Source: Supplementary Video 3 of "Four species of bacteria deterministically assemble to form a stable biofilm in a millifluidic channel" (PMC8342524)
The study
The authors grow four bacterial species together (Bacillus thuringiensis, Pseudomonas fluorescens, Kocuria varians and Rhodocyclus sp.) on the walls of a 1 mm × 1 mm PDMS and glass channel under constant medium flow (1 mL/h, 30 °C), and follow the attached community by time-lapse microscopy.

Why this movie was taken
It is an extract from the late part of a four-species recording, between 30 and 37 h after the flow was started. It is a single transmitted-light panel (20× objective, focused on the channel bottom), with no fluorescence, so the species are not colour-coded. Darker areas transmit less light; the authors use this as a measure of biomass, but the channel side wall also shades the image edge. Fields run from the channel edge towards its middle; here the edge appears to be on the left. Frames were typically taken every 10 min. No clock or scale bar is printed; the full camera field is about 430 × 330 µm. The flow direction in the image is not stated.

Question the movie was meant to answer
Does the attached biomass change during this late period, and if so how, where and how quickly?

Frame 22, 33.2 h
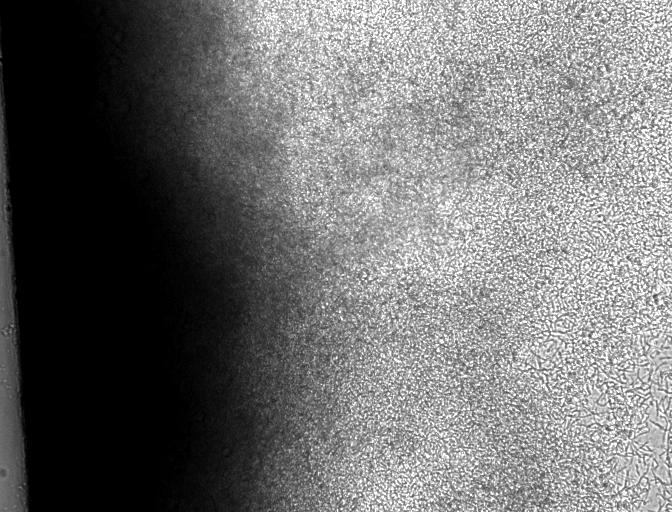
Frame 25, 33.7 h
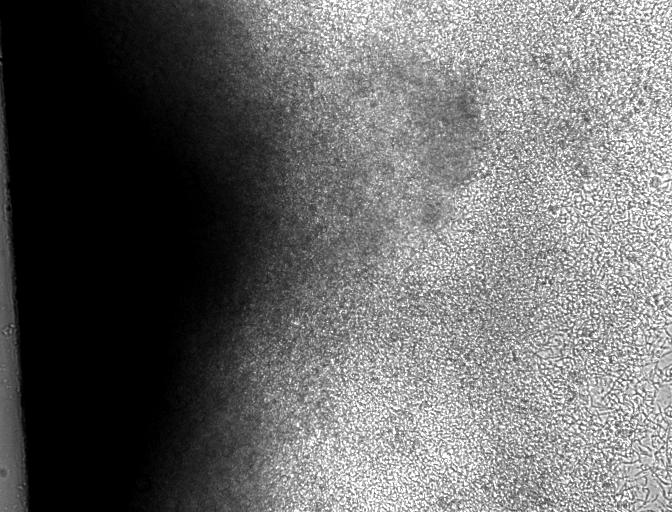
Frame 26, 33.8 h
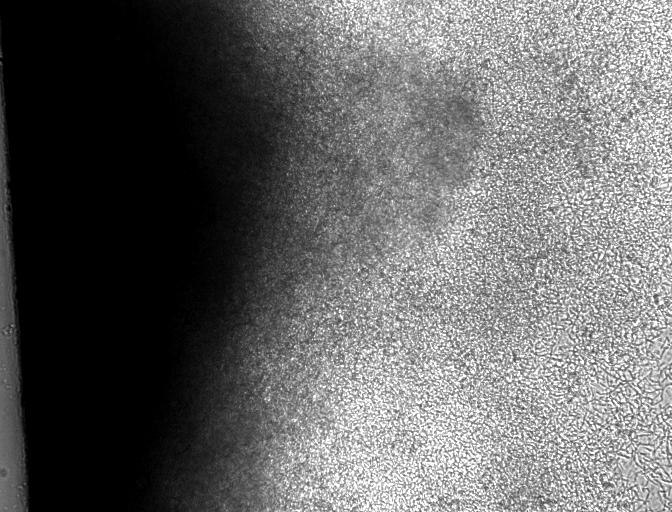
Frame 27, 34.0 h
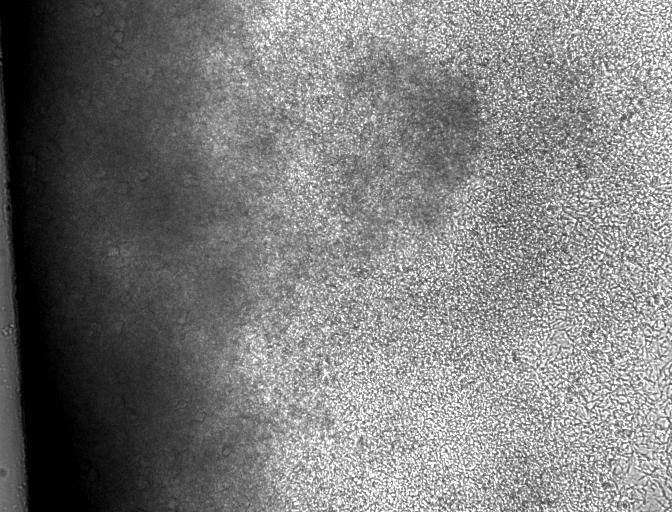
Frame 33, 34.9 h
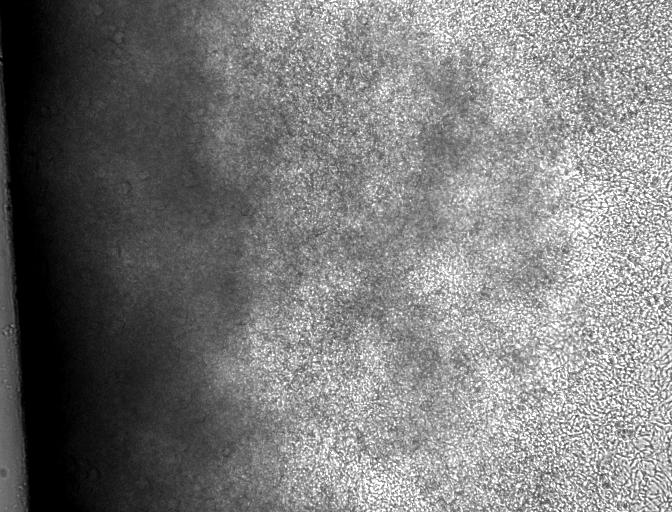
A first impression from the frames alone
Near-complete sloughing of the wall-side film within one frame interval, leaving a cell-bearing layer. Seen: between 33.8 and 34.0 h almost all of the opaque film disappears along the whole visible wall. A grainy, semi-transparent layer remains, and the outer patch and floor cells stay in place. Established: mature biofilms under flow can slough cohesive pieces, and cell-by-cell erosion is normally gradual. Inference: the film failed inside itself or along another wall, not at the floor, and the trigger lies outside what the frames show. The loss is unusual in being so synchronous along more than 300 µm of wall while a smaller patch nearby, apparently weakly held, survives.

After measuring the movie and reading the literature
Dark biofilm mass shifts along wall, then vanishes
In one recording, a thick dark mass of bacteria beside a channel wall shifted along the wall and then vanished between two pictures about ten minutes apart, leaving a thinner layer that had hardly thickened again three hours later.

Untested first. The frames are about ten minutes apart, show no height or species, and come without a pump log. The trigger, the plane of failure and the source of the material are therefore not shown. The count is one near-complete loss in one movie, plus one smaller related case in one other recording.

Seen: between frames 26 and 27 the near-black share of the wall zone fell from 84% to 8% and the dark band narrowed from 114 to about 20 um. The strip outside the wall, the floor texture and the outer patch kept their normal frame-to-frame agreement, so this is not a lamp, focus, drift or splicing artefact. Fine texture recorded at 30-32 h is there again after the loss (correlation 0.21-0.26, shifted controls at most 0.03). A layer older than the loss thus remained, although fixed marks in the glass could contribute.

The first reader's synchronous failure needs a correction. About 20 minutes before the clear frame the lower third thinned while the top third darkened. The shading profile shifted up by 58 and then 30 um, against at most 7 um in nine intervals after the loss. In Video 1 a smaller mass at about 15 h enters from below, advances for about 40 minutes, is at the top edge one frame later and then gone.

The preferred reading is a cohesive mass that shifted along the wall, probably downstream, and then left, at 0.65. Several measurements weaken it. At a fixed threshold the rear edge did not rise between frames 25 and 26 (289, 292 um), which suggests stretching; it rose by 5-20 um only in less clipped bands. Before frame 24 the rear edge is out of view, so growth could explain the slow advance. The front once went backward, early intervals also show small upward shifts, and the cloud control failed in one of seven intervals. In Video 1 the wall film was darker after the mass had passed, not unchanged. A locally grown film that stretched and broke remains possible at 0.25.

After the loss the inner wall bands hardly darkened for three hours. The paper reports detachment in this movie with gaps that refill in under an hour. This fits the smaller loss at frames 18-19 but not the largest one. Figures 1-3 and 5-8 do not plot the event. Modelled growth-sloughing cycles (PMC13669389) and downstream migration (PMC8352988) are of the same kind. What is left as new is small: the size, the shift beforehand and the missing refill of one event. Imaging every few seconds in a wider field, with flow direction and pump pressure recorded, would decide.

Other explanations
Locally grown wall film failing inside itself, first stretching in the flow: 0.25. For: smooth darkening from 30 h, rear edge nearly fixed at 25-26, older thin layer left behind. Against: almost no regrowth afterwards, although an import-free film had grown quickly; loss of the lower part first. It shares with the best reading that the break is above a remaining layer.
Gas bubble or pump pulse as the sole cause: 0.07. For: clearing in one interval; an injected bubble halved biomass (Fig. 2). Against: floor texture and patch undisturbed. As a trigger for either reading above it cannot be excluded.
Mass swung aside and returned: 0.02; it does not return in 3 h.
Lamp, focus, drift or splice: 0.01.

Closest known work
Nearest opened: PMC8342524, the source (text passages and 7 figures): same movie, detachment, recession, passing flocs. Left as new: size of the largest loss, the shift just before it, the older layer below, and no refill in 3 h.
PMC13669389 (passages opened): simulated P. aeruginosa, cycles of growth and large sloughing, more destructive events needing longer regrowth, which would fit the slow refill here; differs in being a one-species model with detachment in milliseconds.
PMC8352988 (passages opened): modelled viscoelastic biofilm moving downstream over hours; detachment left to future work.
PMC12844980, PMC7889892: search abstracts only, not opened; exodus and regrowth in S. aureus; strong basal layer in Chlorella at low shear.

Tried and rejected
Lamp, focus, drift and splice. Matching Video 3 to Video 1 for species colours: best matches are mostly early frames, so it is another field. Texture correlation 26-27 in the wall zone (0.07) is uninformative because frame 26 is black there; replaced by frames 1-13 against 27 with shifted controls. First run of that test failed on a script error. Video 1, against a simple passing floc that leaves the film untouched: its wall film was darker afterwards (lnOD 2.52 at frame 88, 3.06 at 95, px 30-80). Video 1 at 25-26 h: large frame-to-frame changes are mixed with large passing flocs, so not counted. Video 5: declines in steps of at most 11.3 grey levels, partly saturated. Video 6 at 8 sampled frames only darkens. Video 4 at 4 sampled frames: early Bt clusters, no wall film. Nine literature searches found no experimental match, limited to openly licensed titles and abstracts.

